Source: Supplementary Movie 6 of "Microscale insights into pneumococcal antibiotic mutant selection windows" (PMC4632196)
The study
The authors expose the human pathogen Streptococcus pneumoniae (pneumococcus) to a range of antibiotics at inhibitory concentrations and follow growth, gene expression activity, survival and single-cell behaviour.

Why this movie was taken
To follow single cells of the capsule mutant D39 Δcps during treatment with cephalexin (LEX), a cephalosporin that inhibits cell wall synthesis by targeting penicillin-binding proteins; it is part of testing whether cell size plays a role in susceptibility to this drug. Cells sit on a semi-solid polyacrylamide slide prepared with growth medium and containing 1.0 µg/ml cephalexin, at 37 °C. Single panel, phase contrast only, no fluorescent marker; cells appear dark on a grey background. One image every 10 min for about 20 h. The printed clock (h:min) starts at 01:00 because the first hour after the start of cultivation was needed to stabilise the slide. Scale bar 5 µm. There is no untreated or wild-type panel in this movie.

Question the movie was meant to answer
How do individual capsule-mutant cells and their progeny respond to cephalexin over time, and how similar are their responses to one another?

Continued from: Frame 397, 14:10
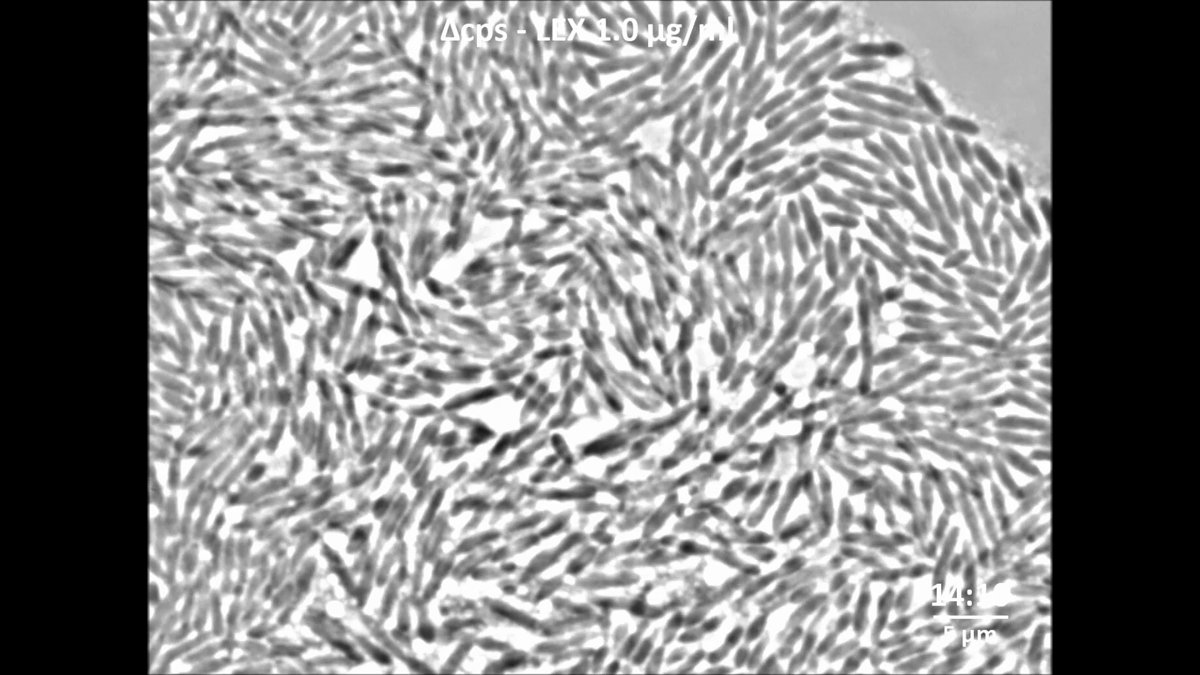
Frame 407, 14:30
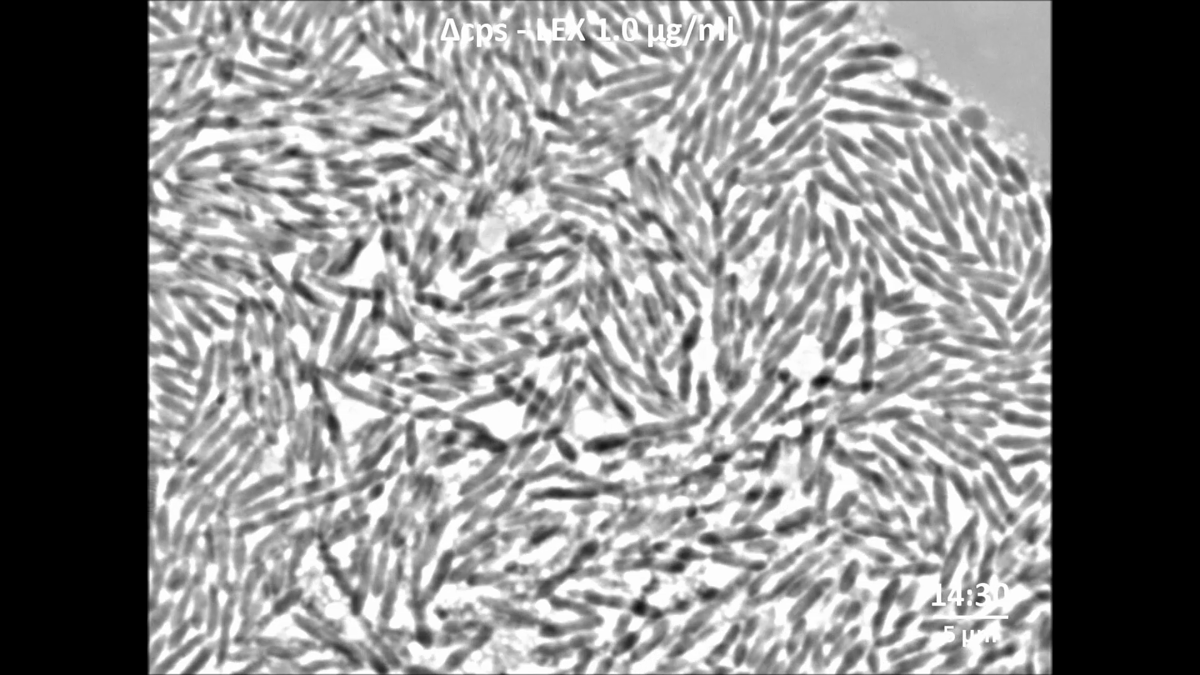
Wall failure is now catching cells across the colony, including one at the growing edge. Between 14:20 and 14:30 a dense rod in the front row is replaced by a round, evenly grey body about 2 µm wide. This is probably a cell whose weakened wall no longer holds a rod shape but whose membrane still keeps some cytoplasm, the same grey state in which earlier bodies began before paling to ghosts. Its neighbours stay rod-shaped, so crowding alone does not explain its fate.

In the interior, a pale gap with faint grey remnants opens in the left overlap zone by 14:20. A rounded ghost and granular debris become clear in the upper opening, supporting lysis there. A faint round outline also appears in the gap beside the spindle-shaped one, so a missed lysis is plausible there too. Finer grains among the lower cells may be fresh debris, or old debris coming into focus.

Living rods continue to realign and many are waisted, but the front gains well under 1 µm in twenty minutes, so outward expansion has become very slow.

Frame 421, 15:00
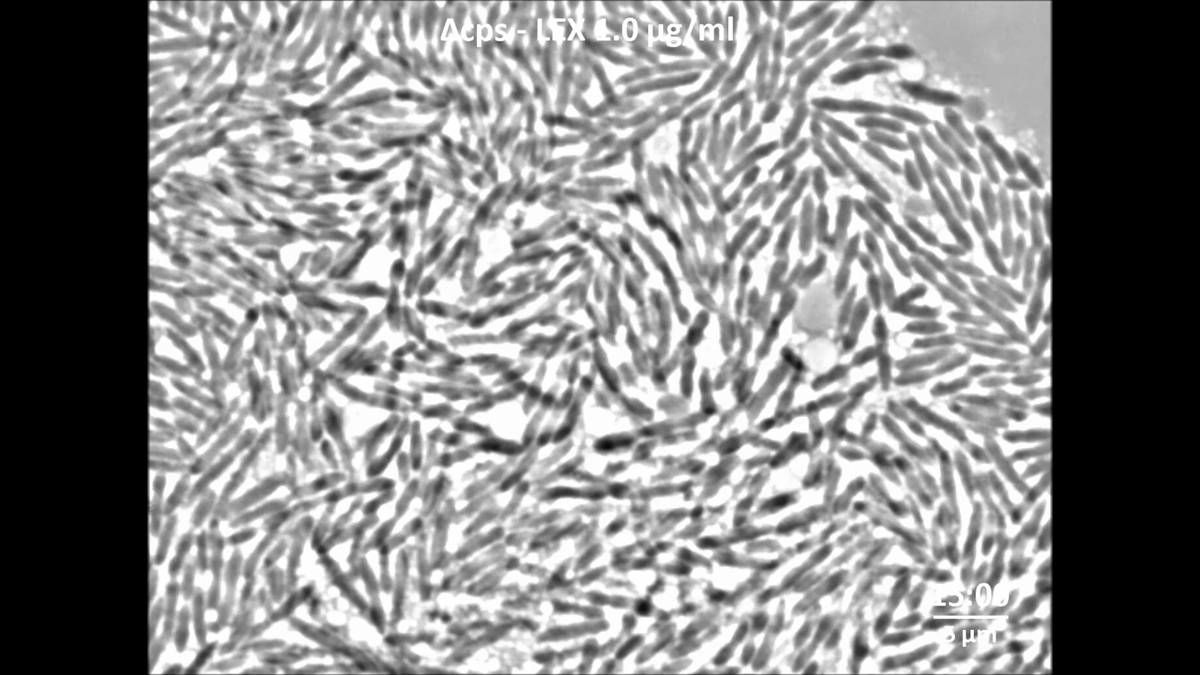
Wall failure becomes more frequent, and several cells are now caught in the act of losing their rod shape. Between 14:40 and 14:50 an even-grey body about 2.5 × 3.5 µm replaces rods beside an older ghost. It covers about two to three times the area of a neighbouring rod, so a cell with a failing wall probably took up water, flattened, or both, with its membrane still holding some cytoplasm. By 15:00 two smaller grey bodies appear, one beside a long dark chain and one behind the front. The grey cell at the front has paled, supporting this state as a step toward a ghost.

Other rods near the front and in the right interior give way to granular debris, suggesting direct lysis. The front gains less than 1 µm in thirty minutes, extending the slowdown already under way. Cephalexin damage may still drive these deaths, but nutrient shortage or acidification with LytA-mediated autolysis could contribute. Most neighbours remain dense rods.

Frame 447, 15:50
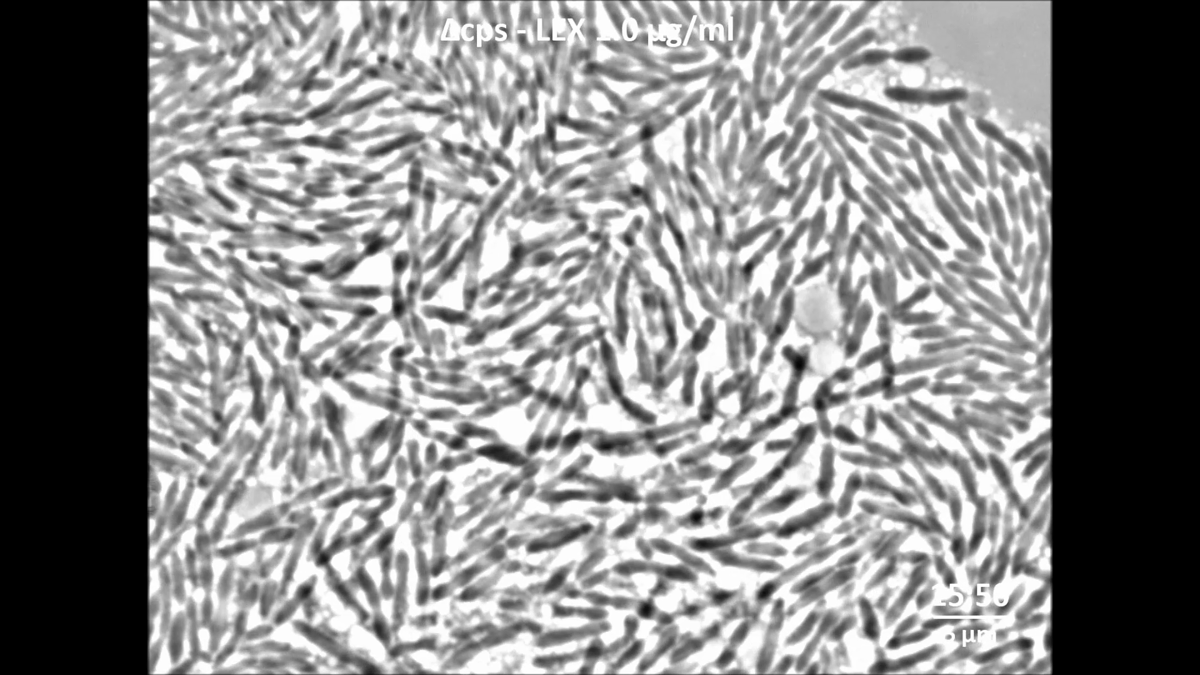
Expansion has essentially stalled while lysis continues, so deaths are no longer clearly outpaced by growth. The front holds almost the same position for fifty minutes, the end of a gradual slowdown over the preceding hours, although new cells could still be hidden by overlap.

The grey, rounded cells behave differently as their walls fail. The one beside the long dark chain persists until about 15:30, with a smaller one nearby, then both give way to granular debris by 15:40. The one behind the front also pales and disappears. A membrane-bound, partly emptied state can therefore last tens of minutes before collapse. The largest persists, becoming rounder, as does the smaller ghost beside it that formed at 13:30. A new one appears among rods at the lower left by 15:50.

Lower-interior rods realign and separate into sharper outlines with wider gaps, probably because lysis relieves crowding, though focus may contribute. Most cells stay dense. Residual cephalexin damage, nutrient limitation and LytA-mediated autolysis remain possible causes.

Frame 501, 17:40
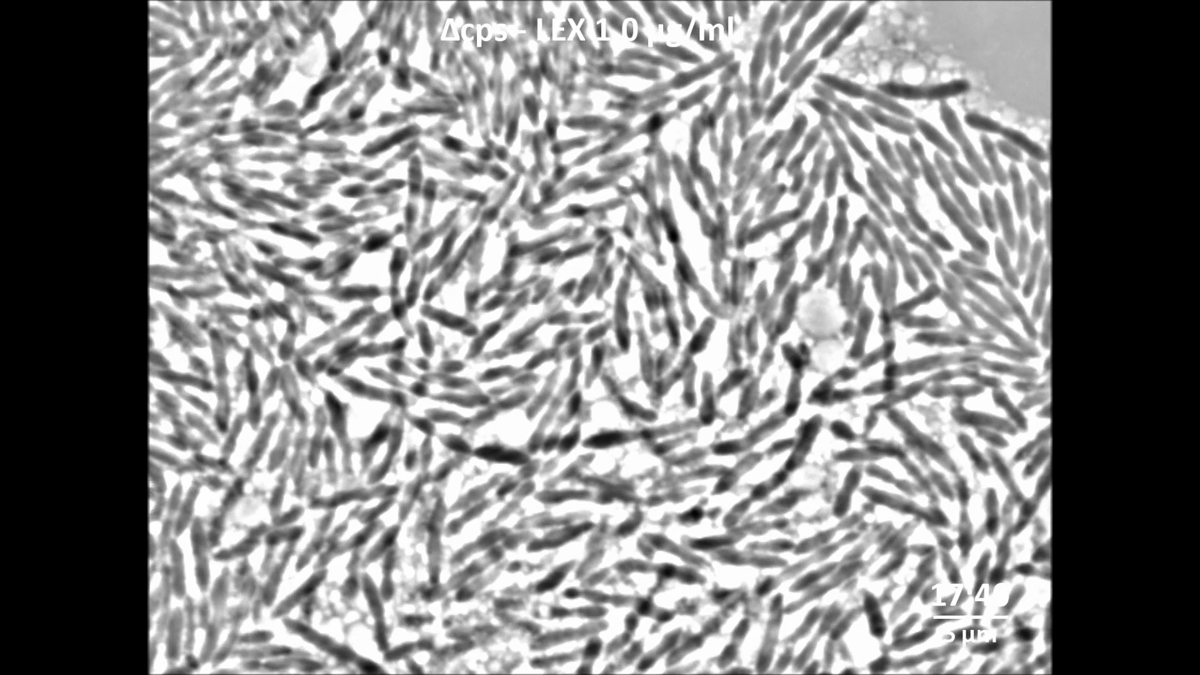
The colony has passed from stalled growth into slow, patchy death. Over nearly two hours the front stays put and many interior rods keep almost the same positions and lengths, so net growth has effectively stopped, probably through nutrient shortage or acidification. Lysis continues regardless. One of two isolated rods at the front's debris-filled edge vanishes between 16:30 and 16:40, leaving vesicles, while its neighbour remains dense to 17:40. Clusters of vesicles and granular debris spread through the lower left and beneath the central chain, and pale openings appear in the upper left by 17:20–17:40.

Beta-lactams generally kill growing pneumococci best, so deaths during arrest shift the balance toward autolysis; in other work, prolonged stationary phase itself activates LytA (PMC6456293). An untreated wild-type colony from the same study also collapses, mostly between 15:00 and 17:00, so late death need not require cephalexin, although walls weakened by the drug may add to it here. The grey cell at the lower left rounds up, pales and persists with granules around it, and the largest also stays rounded and pales, so some emptied envelopes last for hours. Most rods still look intact, though density does not prove viability.

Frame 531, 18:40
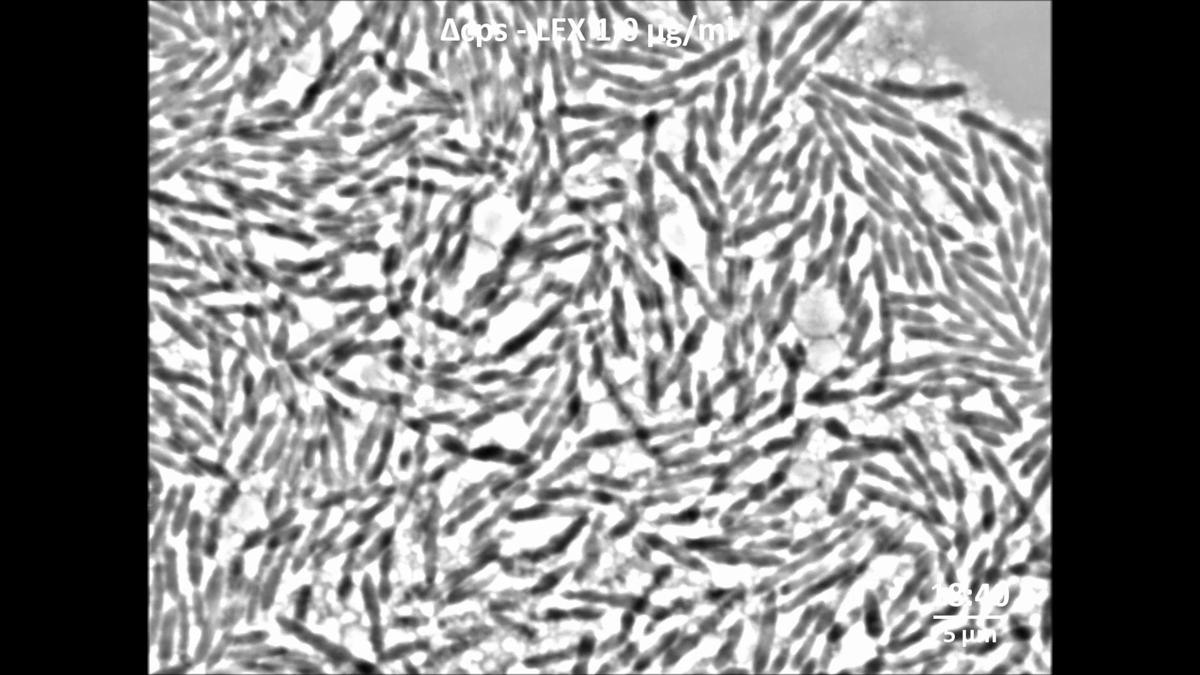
The arrested colony keeps eroding through local lysis, now concentrated in its crowded, overlapping centre. A pale opening with a rounded ghost and a thin envelope-like strand replaces rods in the upper centre by 18:00 and persists. The long dark chain also breaks: its middle links thin from 18:00 and are gone by 18:20, leaving a gap. Its right-hand dense body drops to ordinary rod density, more likely through lost overlap than leakage. By 18:40, new ghosts lie in the narrow upper gap and among the left interior rods, with round vesicles beneath the chain.

Neighbouring rods shift into the freed space, but the front and its ordered monolayer hardly change, and the remaining isolated rod stays dense. Central cells may face greater starvation, acidity or LytA released by dying neighbours, adding to earlier cephalexin damage, though this movie cannot separate these causes. The largest rounded body also persists, so some failed envelopes resist breakdown for hours.

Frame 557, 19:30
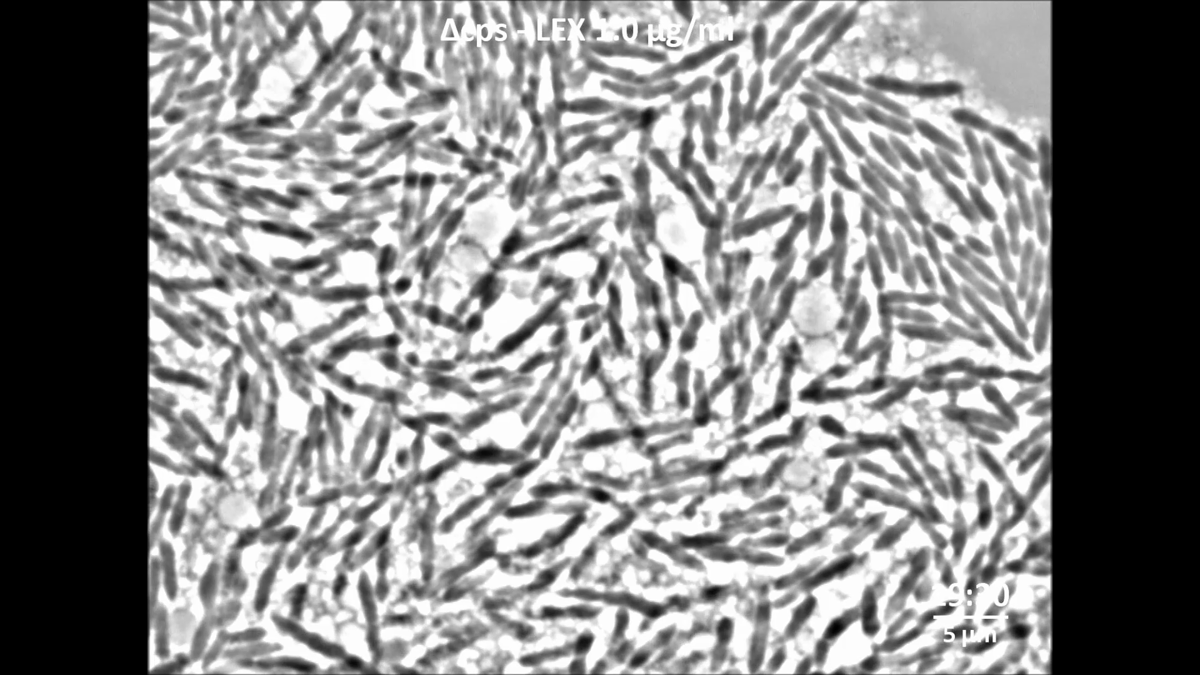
Lysis continues across the arrested colony, spreading well beyond the crowded centre. In the upper-centre opening, the thin strand seen at 18:40 bows outward, and by 19:20 a second rounded, grey body lies beneath it. The strand therefore now looks like the edge of an envelope, probably from a cell whose wall failed while its membrane kept some contents. Also by 19:20, a pale ghost replaces rods in the upper left.

The ordered rods at the lower left thin out, and a new pale grey body about 2 µm wide appears among them by 19:20–19:30. Vesicles and granules become more plentiful beneath the central chain. Neighbouring rods slide and turn into the vacated space, which probably explains some of the movement without growth.

The front and its isolated rod hardly change, and the largest rounded body persists. Cells sharing the same conditions still die one by one, which fits uneven wall damage or LytA activation under starvation, though neither is measured here.

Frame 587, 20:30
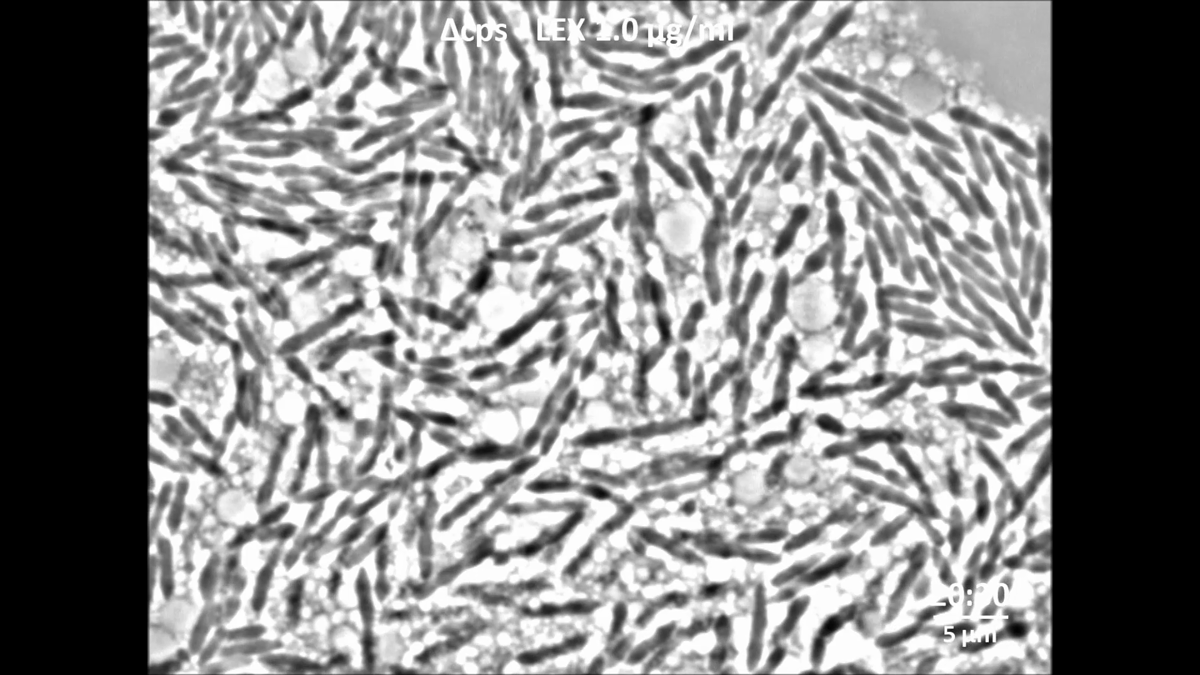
Lysis speeds up and reaches the last isolated rod at the front, which had stayed dense for hours. Between 19:50 and 20:10 this rod, about 6 µm long, turns lumpy and then becomes a grey, rounded body that swells to about 3 µm by 20:30 and persists. Its wall has probably lost the strength to hold a rod shape while its membrane retains some contents, so earlier density did not mean lasting integrity.

Similar grey bodies appear at the left margin and in the lower interior by 20:10, then pale, while rods left of the upper-centre opening give way to ghosts and debris from 20:00. The two ghosts in that opening begin collapsing into granular material between 20:10 and 20:20, after about two hours and one hour as rounded envelopes, so final breakdown can be abrupt. Starvation-linked LytA activity on drug-damaged walls remains plausible but unmeasured.

The ordered rods behind the front barely change, and the largest rounded body persists. Even close relatives under shared conditions thus still differ widely in when they fail.

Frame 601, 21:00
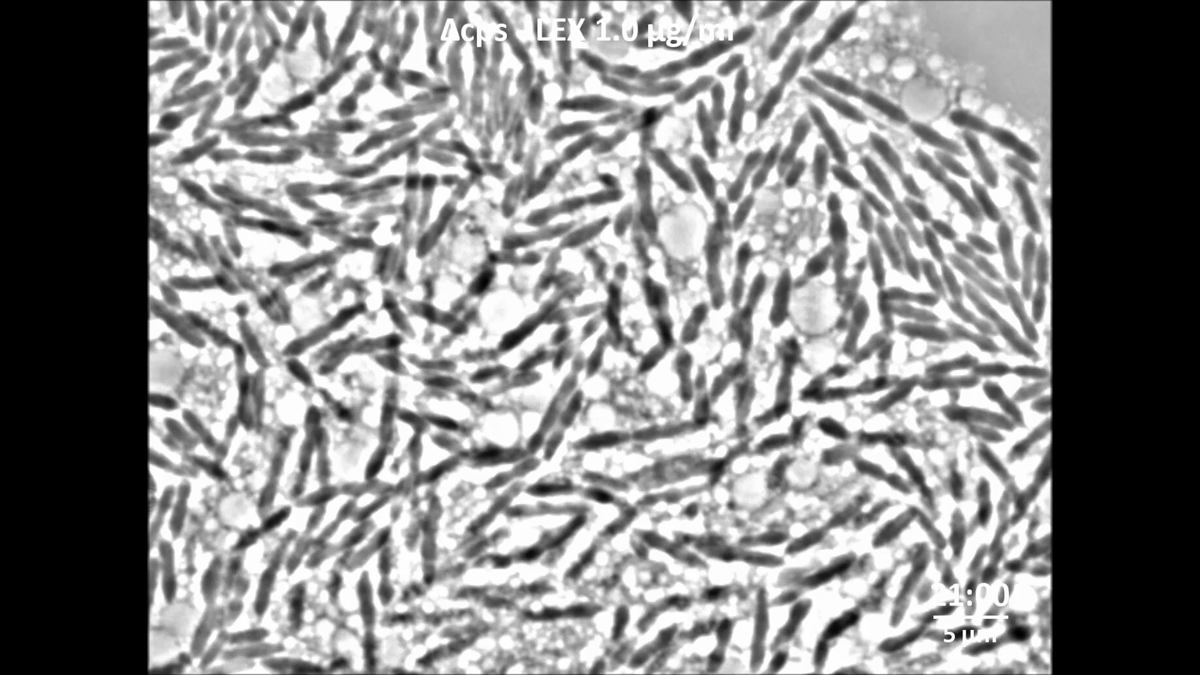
Lysis keeps eroding the stalled colony to the end, and some cells now fail without a visible rounded stage. A dense rod above the largest rounded body is still intact at 20:50 but has been replaced by granular debris at 21:00. In the centre, the lower part of a vertical chain becomes granules between 20:40 and 20:50, and a neighbouring rod tilts into the space. Rods in the lower interior give way to vesicles by 20:40. These cells probably lost wall and membrane integrity almost together, although a rounded stage shorter than ten minutes would be missed.

Elsewhere, failed envelopes last much longer: the largest body and the one at the front, formed by 20:10, both remain rounded. Wall damage, membrane stability and LytA activity may differ between cells, but none is measured. Most remaining rods look intact, with no clear regrowth, so the progeny's shared response to cephalexin hides widely different times and modes of death.

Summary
Pneumococci build wall at midcell, where penicillin-binding proteins drive both elongation and septum closure. Cephalexin upset this balance. From 01:00 to 03:50 the families kept growing, but septation lagged and short ovoids became rods, mostly 3–5 µm and up to about 7–10 µm, with little change in width. Lysis began around 03:00–03:20. The two four-cell families were extinct by 04:00 and 05:40. The nine-cell cluster stalled near 20 cells until 04:40, then recovered shorter, waisted cells and reached about 200 by 09:10. A second colony entered at 09:50 and merged with it; perhaps 800 or more cells were visible by 11:50. From 12:20 crowding probably pushed cells over one another. Scattered wall failure continued, and the front slowed gradually from 9–10 µm per hour before 12:50 to about 3 µm per hour by 14:10, stalling by about 15:00–15:50. Lysis then eroded the arrested colony until 21:00, with bursts around 20:00–20:30, leaving vesicles, granules and rounded envelopes among dense rods. Falling active drug may have allowed the recovery, and starvation-linked autolysis probably contributed to late death; neither was measured.

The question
The movie answers this partly. Individual responses are clear: cells elongate, divide late, then lyse or leave dividing descendants. The early elongation is broadly shared (03:50), but fates are not. Two families die by 05:40 while one expands (09:10), and close relatives later lyse beside intact neighbours (14:10, 17:40, 21:00). Timing differs by hours, and the route differs too, from direct disintegration to persistent rounded bodies. Only three families are followed from the start, overlap hides lineages after about 12:20, and dense rods may not be viable. Companion movies of the encapsulated strain help: untreated cells stay short, whereas at 0.83 µg/ml cephalexin some families elongate and lyse by about 04:00 and others recover. Elongation with uneven survival therefore does not require capsule loss. Strain and dose differ, so the movies cannot show how cell size changes susceptibility.

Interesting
First, septation recovered after 04:40 in the largest starting family, while both smaller ones died. Local density may protect cells by lowering active drug, but in the companion wild-type movie recovering families began with only a few cells, so chance or a pre-existing tolerant subpopulation is at least as likely; the study's heteroresistant variant grows readily in cephalexin. Confidence in a density effect is low. Seed defined microcolony sizes, replenish drug by microfluidics, and re-test survivors' MIC and sequence their PBP genes.

Second, some failed cells become rounded, evenly grey bodies. One formed at 13:30 and the largest, formed at 14:50, persisted to 21:00, whereas others collapsed within an hour. They may be spheroplast-like cells with membranes outlasting the wall. The persistence is clear, the identity moderately likely. Combine fluorescent D-amino acids with membrane-potential and permeability dyes, then wash out drug to test regrowth.

Third, lysis continued for hours after expansion stopped, although beta-lactams usually kill growing cells best. An untreated wild-type colony in companion movies also collapses, mostly between 15:00 and 17:00, and LytA lyses stationary pneumococci in other work (PMC6456293), so ordinary autolysis is a strong candidate. The treated colony instead died cell by cell and kept most rods, perhaps because it arrested later or its walls differ. Confidence is high for the pattern, moderate for autolysis, low for a drug contribution. Compare untreated and treated Δcps with and without lytA, under fresh-medium flow and controlled pH.

